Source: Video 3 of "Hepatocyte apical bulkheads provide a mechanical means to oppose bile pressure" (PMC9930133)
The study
The authors use mouse hepatocytes differentiated in culture for 5 days from embryonic (E13.5) liver hepatoblasts. Neighbouring cells form between them a closed, elongated lumen, the bile canaliculus, lined by their apical membranes and an actin cortex. Apical bulkheads are F-actin-containing extensions of the apical membrane that cross this lumen and connect the facing cells. The authors use microscopy, microinjection, laser cuts and a model to study their mechanics.

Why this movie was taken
It is the control for cuts of single bulkheads. Here an 800 nm femtosecond pulsed laser is aimed at the apical membrane away from bulkheads. Live cells, no genetic change; one grey channel shows F-actin labelled with SiRactin. Single panel, confocal imaging at 4 Hz (0.25 s per frame), with a printed clock running from -5 to 9 sec; time zero is presumably the laser cut. Playback is 5 times normal speed. Scale bar 5 µm.

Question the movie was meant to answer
Does the shape or size of the canaliculus change after its apical surface is cut, and if so how, where and how fast?

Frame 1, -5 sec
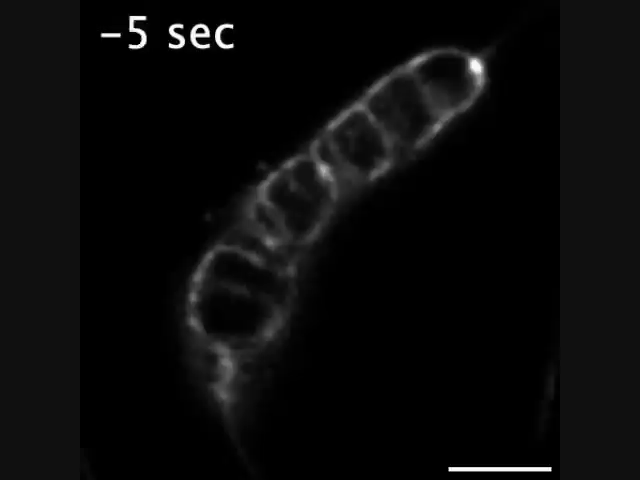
Two neighbouring hepatocytes enclose a bile canaliculus here, a closed lumen about 20 µm long and 4-5 µm across at its widest, walled by their apical membranes and the SiRactin-labelled actin cortex beneath. In hepatocytes generally, bile salt and ion secretion draws water into such a lumen, so a sealed canaliculus builds up pressure, which cortical tension and tight junctions must hold. A tube under pressure tends to widen, and bulkheads are thought to resist this by tying the facing walls together.

Before the cut, the cortex looks continuous along most of the outline, and the wall bulges outward between bulkheads, as expected if a pressurised lumen is held in at those points. Several F-actin bands cross the lumen. Others fade partway, probably because they leave the focal plane, so a single optical section cannot show whether they span it. F-actin is concentrated at one tip, and a faint actin line leaves each end, probably the continuing cell-cell contact.

The laser will hit the apical surface away from bulkheads. If pressure inflates the lumen, a breach should let fluid escape and the canaliculus shrink within seconds; if cortical tension dominates locally, the cut edges should recoil with little volume loss. Both could occur together.

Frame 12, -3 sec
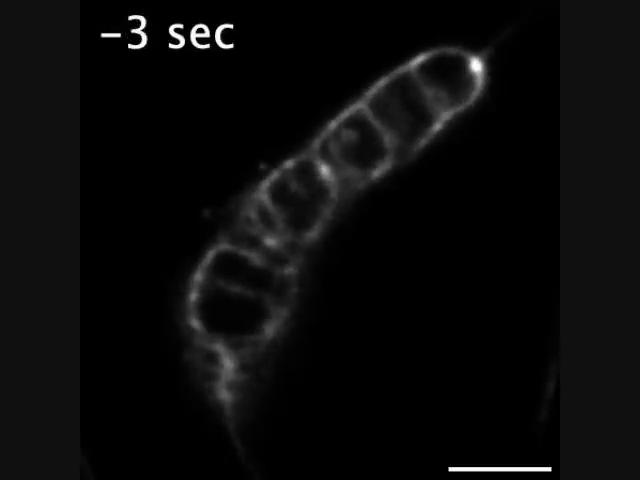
The canaliculus holds its shape over these two seconds before the cut: its length, its width and the bulges between bulkheads stay the same, and the bulkheads keep their positions along the cortex. The forces on the apical wall are therefore close to balance on this time scale, probably luminal pressure against cortical tension and bulkhead pull. Steadiness alone does not prove that the lumen is pressurised, because a slack wall could also stay still. Secretion and actomyosin remodelling usually reshape such lumens over minutes, so this stretch is a good baseline: a shape change within seconds of time zero could be attributed to the cut.

Inside one middle compartment a faint F-actin patch becomes clearer at the end, with no movement of the wall around it. It may be part of a bulkhead or apical fold shifting slightly into the focal plane, and it is too brief so far to read as new actin assembly.

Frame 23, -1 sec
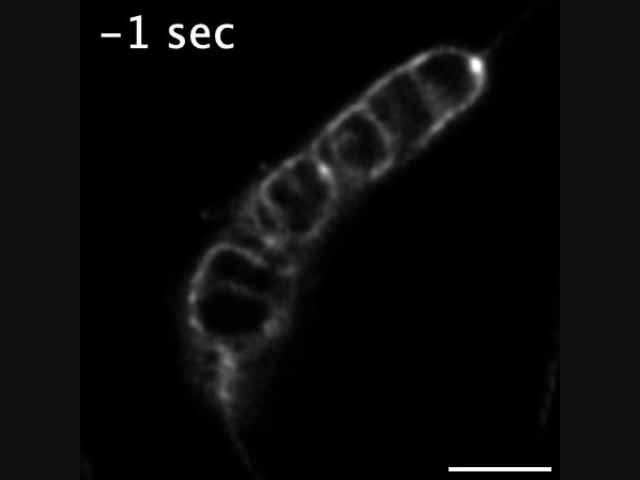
The canaliculus is still mechanically steady just before the cut: its outline, the bulges between bulkheads and the points where the bulkheads meet the cortex all stay in place, which extends the baseline to about four seconds. The wall is not creeping or pulsing on this time scale, with widths between bulkheads constant to within about 0.05 µm, but its steadiness still cannot separate a pressurised lumen from a slack one.

The F-actin patch in the middle compartment persists, now looking more like a small curl, while the wall around it stays still. That persistence makes a real structure likelier than noise, probably an apical fold or part of a bulkhead cut obliquely by the optical section. The cortex on the inner curve of the widest compartment is weak next to the outer curve, but its F-actin signal stays level, so this cortex is not losing actin before the cut. Because the stretch is dim from the start, a faint cortex there after the cut should not by itself be read as a breach.

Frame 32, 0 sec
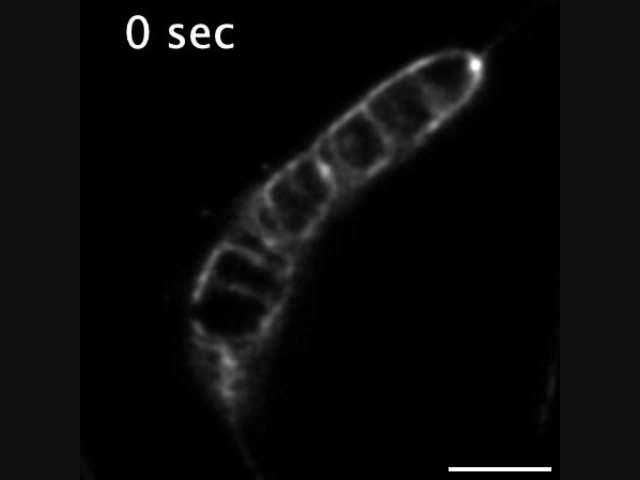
The laser has opened the apical cortex, and the canaliculus is deflating. A gap of roughly 1 µm interrupts the F-actin on the outer curve of the widest compartment, where the cortex was continuous until the last half second or so. Bleaching alone could darken that stretch, but the wall beside it has also flattened from a rounded bulge to a nearly straight line and this compartment has lost 0.5-0.7 µm of width, so a mechanical breach is likelier.

The change reaches beyond the cut: within about a quarter of a second, compartments right up to the distal tip are already 0.3-0.4 µm slimmer and their bulges flatter. This suggests that the lumen was under pressure and that the drop passes around the bulkheads; electron microscopy of such canaliculi found that bulkheads do not divide the lumen into separate chambers [PMC8329733]. The gap is as wide in the first image after the cut as it is now, so either recoil of its edges finished within a quarter of a second or the laser simply removed that much cortex; local recoil would in any case not easily flatten distant walls. The visible bulkheads remain attached, and length has barely changed. The inner-curve cortex of the cut compartment moves inward and shows more F-actin signal from the first image after the cut, probably because the wall compacts or turns more edge-on to the optical section as the lumen empties.

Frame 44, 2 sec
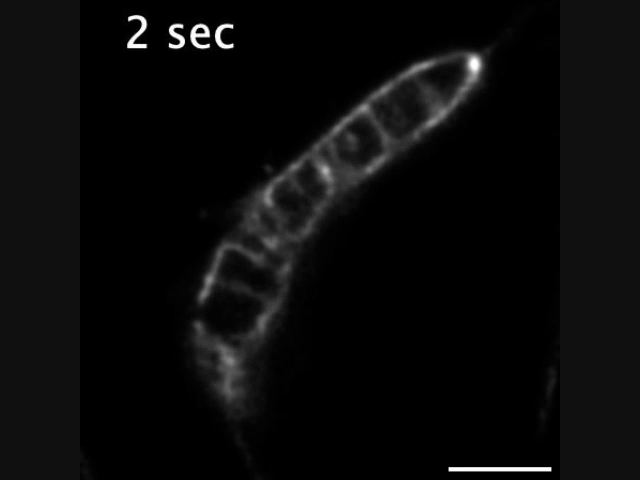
The canaliculus keeps deflating, mainly by narrowing: its facing walls move closer together by a few tenths of a micron, while its ends stay put and its length barely changes. The narrowing is gradual and runs the whole length. The outer wall between bulkheads, scalloped at time zero, is now nearly straight, and the distal tip tapers more sharply. This strengthens the case for shared luminal pressure draining through the breach, with cortical tension probably pulling the walls in as the outward load falls.

The gap in the cortex stays about 1 µm wide, with its edges drawn inward, so continued recoil of the cut is an unlikely driver; nor has F-actin visibly closed it. The bulkheads remain attached and mostly straight as they shorten, suggesting they are not simply buckling.

A small, rounded F-actin spot has become clear in a middle compartment, probably an apical fold or bulkhead edge brought into focus by the collapse rather than new assembly.

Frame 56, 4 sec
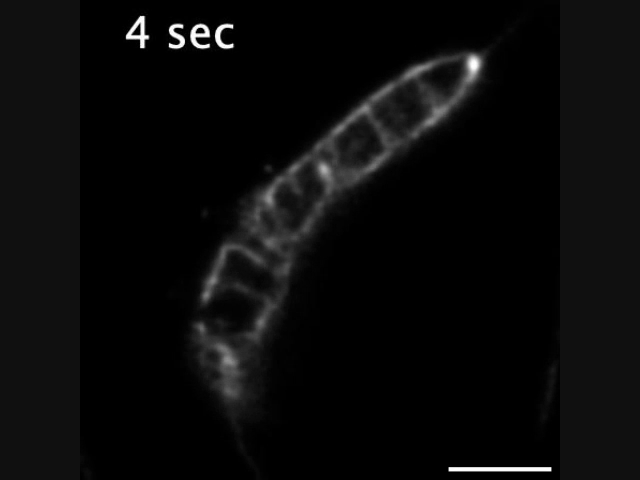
The canaliculus is still deflating, but more slowly: its walls draw in only slightly further, most noticeably around the cut compartment and toward the distal tip, while its length stays nearly constant. Most of the narrowing visible so far came earlier, as expected if the pressure difference driving outflow has largely run down and the walls are relaxing toward a new balance. Slowing alone cannot separate loss of pressure from viscous resistance in the cortex or bulkheads.

The breach remains about 1 µm wide, so rapid F-actin resealing is unlikely to explain the slowdown, although the membrane, unlabelled here, could have sealed. The bulkheads keep their attachments; the one nearest the cut looks slightly more bowed, perhaps because its span is shortening and its tension easing.

The rounded F-actin spot in the middle compartment has faded without local wall movement, which favours a fold shifting through the focal plane over new actin assembly.

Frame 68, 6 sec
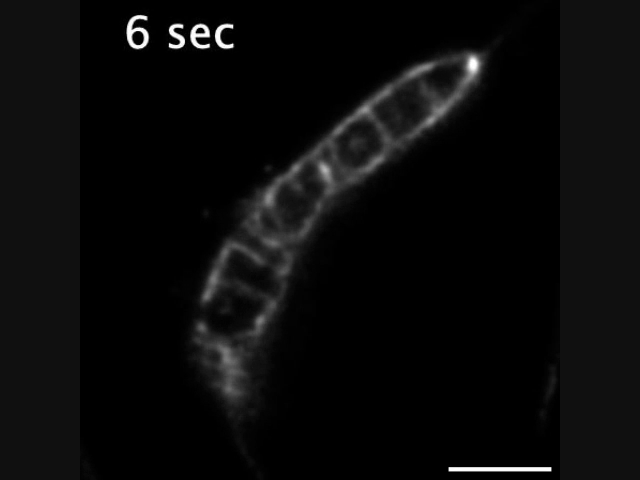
The canaliculus is approaching a new mechanical balance: its walls draw in by perhaps another tenth of a micron, barely above the frame-to-frame flicker, and its length and ends hold. The lumen has not collapsed, so whatever pressure remains is probably now balanced by the cortex, with the bulkheads and surrounding cytoplasm perhaps helping to keep it open. Very slow viscous creep could look the same over two seconds.

The F-actin gap stays about 1 µm wide, so the cortex is neither recoiling further nor visibly resealing. The bulkheads remain attached, which fits a cut that left these links intact.

The rounded F-actin spot in the middle compartment returns within about a second and persists as a small curl, and a fainter spot appears in the cut compartment. The earlier fading was therefore not a lasting loss. Probably folds or roof and floor cortex are moving into the optical section as the lumen flattens, though new actin assembly cannot be excluded.

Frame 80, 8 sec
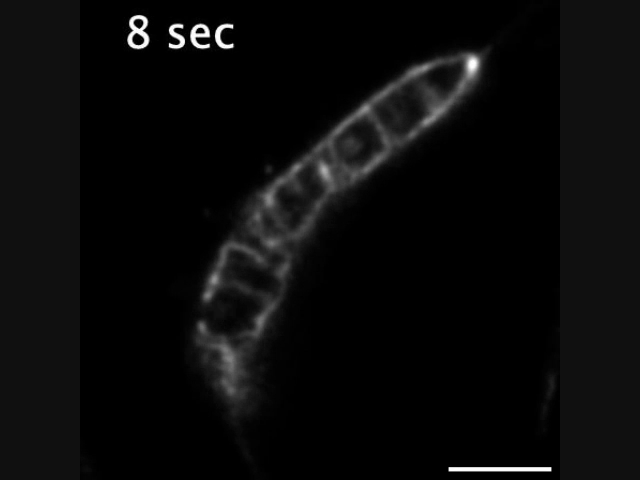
The canaliculus has nearly settled into a narrower shape. Its length, ends and outer wall hold, and the only further change is a slight inward creep of the inner-curve wall, about 0.05 µm at most, spread along most of the length including the cut compartment. That residue, close to the limit of what this image can show, could be slow viscous relaxation of the cortex or a trickle of fluid still leaving. Most of the narrowing came in the first few seconds, so the response looks like a fast pressure drop followed by a plateau, with the lumen still open.

The F-actin gap stays about 1 µm wide with no visible repair, and the bulkheads remain attached. In laser-wounded HeLa cells, F-actin recovery at the wound became significant after about 30 s [PMC6636100], so its absence here is unsurprising.

The curl in the middle compartment persists. The faint spot in the cut compartment has spread into a patchy haze that stays above the pre-cut level, and its neighbour keeps the haze it had gained by about 4 sec. Roof or floor cortex lying nearer the optical section in the flattened lumen is a likely source; out-of-focus light from the closer walls could add to it.

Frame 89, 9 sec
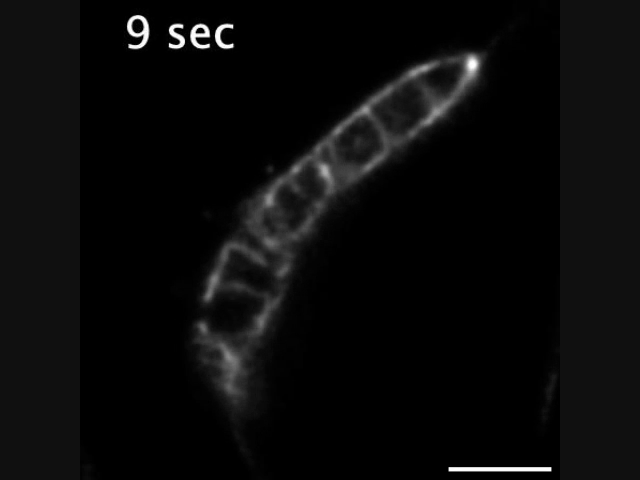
The canaliculus has reached its plateau: over this last second its width, length and ends show no change above the flicker between frames, so the slight inward creep of the inner wall has not clearly continued. The apical wall is again near force balance, now in a narrower shape, probably with little luminal pressure left and the cortex, bulkheads and surrounding cytoplasm holding the lumen open. A slower drift would need a longer recording.

The F-actin gap is still about 1 µm wide and the bulkheads remain attached. The curl in the middle compartment dims only at the very end, too briefly to mean disassembly.

Overall, cutting the apical surface away from bulkheads makes the whole canaliculus narrow within a few seconds, by 1.1-1.5 µm at the cut compartment and about 0.9-1.0 µm in the others, with almost no shortening. Waists at bulkheads draw in less, so the outline ends less scalloped. This fits a shared pressure being released better than purely local recoil, although pressure was not measured and one optical section cannot give volume.

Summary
Two hepatocytes enclose a bile canaliculus whose shape reflects a balance between luminal pressure, cortical tension and bulkheads tying the facing walls together. From -5 to -1 sec the canaliculus is steady, its wall bulging between bulkhead attachments. Around 0 sec the laser opens a gap of about 1 µm in the F-actin of the outer wall of the widest compartment. That wall straightens at once, and compartments up to the distal tip slim within the first quarter second. By 2 sec about three quarters of the narrowing is done: the scalloped outer wall is nearly straight and the distal tip has become pointed. The deflation keeps slowing, and by 8-9 sec the canaliculus has settled into a narrower, still open shape. The cut compartment is then 1.1-1.5 µm narrower than before and the others about 0.9-1.0 µm, while the waists at bulkheads draw in less and overall length changes by only about 1%. The visible bulkheads stay attached, and the F-actin gap neither widens nor closes. Release of a shared luminal pressure explains this best, with cortical tension probably driving the walls inward.

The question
Yes: the canaliculus narrows after its apical surface is cut. Comparing -1 with 2 sec shows the main change: the wall flattens at the cut and also in compartments up to the distal tip, while the ends nearly hold. The outlined area in this section falls by a little over a fifth. About a third of that loss is present in the first image after the cut, about 60% by 1 sec and three quarters by 2 sec, with a near plateau by 6-9 sec. In a companion movie a bulkhead is cut instead: that canaliculus widens locally and does not narrow along its length in the first 2 sec, so laser exposure alone does not cause this response. The movie clearly answers whether, where and how fast the outline in this section changes. It answers size only partly, because one optical plane cannot give volume and this is one canaliculus. Pressure loss as the cause is inferred, since neither pressure nor fluid outflow was measured.

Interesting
1. Distant compartments slim within about a quarter second of a single cut, so bulkheads probably let fluid or pressure pass. This fits electron microscopy showing that bulkheads do not divide such lumina into chambers [PMC8329733]. I am confident of the response, moderately of the route here; deformable but sealed bulkheads could also transmit pressure. Injecting dye into one compartment and imaging in 3D would test this.

2. The blunt distal tip becomes pointed, while its F-actin-rich spot stays near the cell-cell contact, moving inward by only about 0.2 µm. The contact may anchor the tip, so falling pressure reveals a pull along it. The shape change is clear, the anchoring a guess. Cutting the contact before or after deflation, with a junction marker, would test it.

3. The inner-curve cortex of the cut compartment gains F-actin signal from the first image after the cut, rising by about half within 1-2 sec, and the lumen interior grows hazier over the following seconds. The cortex may compact as the wall shortens, or the collapsing wall, roof and floor may come into the focal plane. New assembly seems less likely at this speed. The rise is clear, its cause uncertain. Fast z-stacks with a membrane marker, with and without an actin polymerisation inhibitor, would separate these.

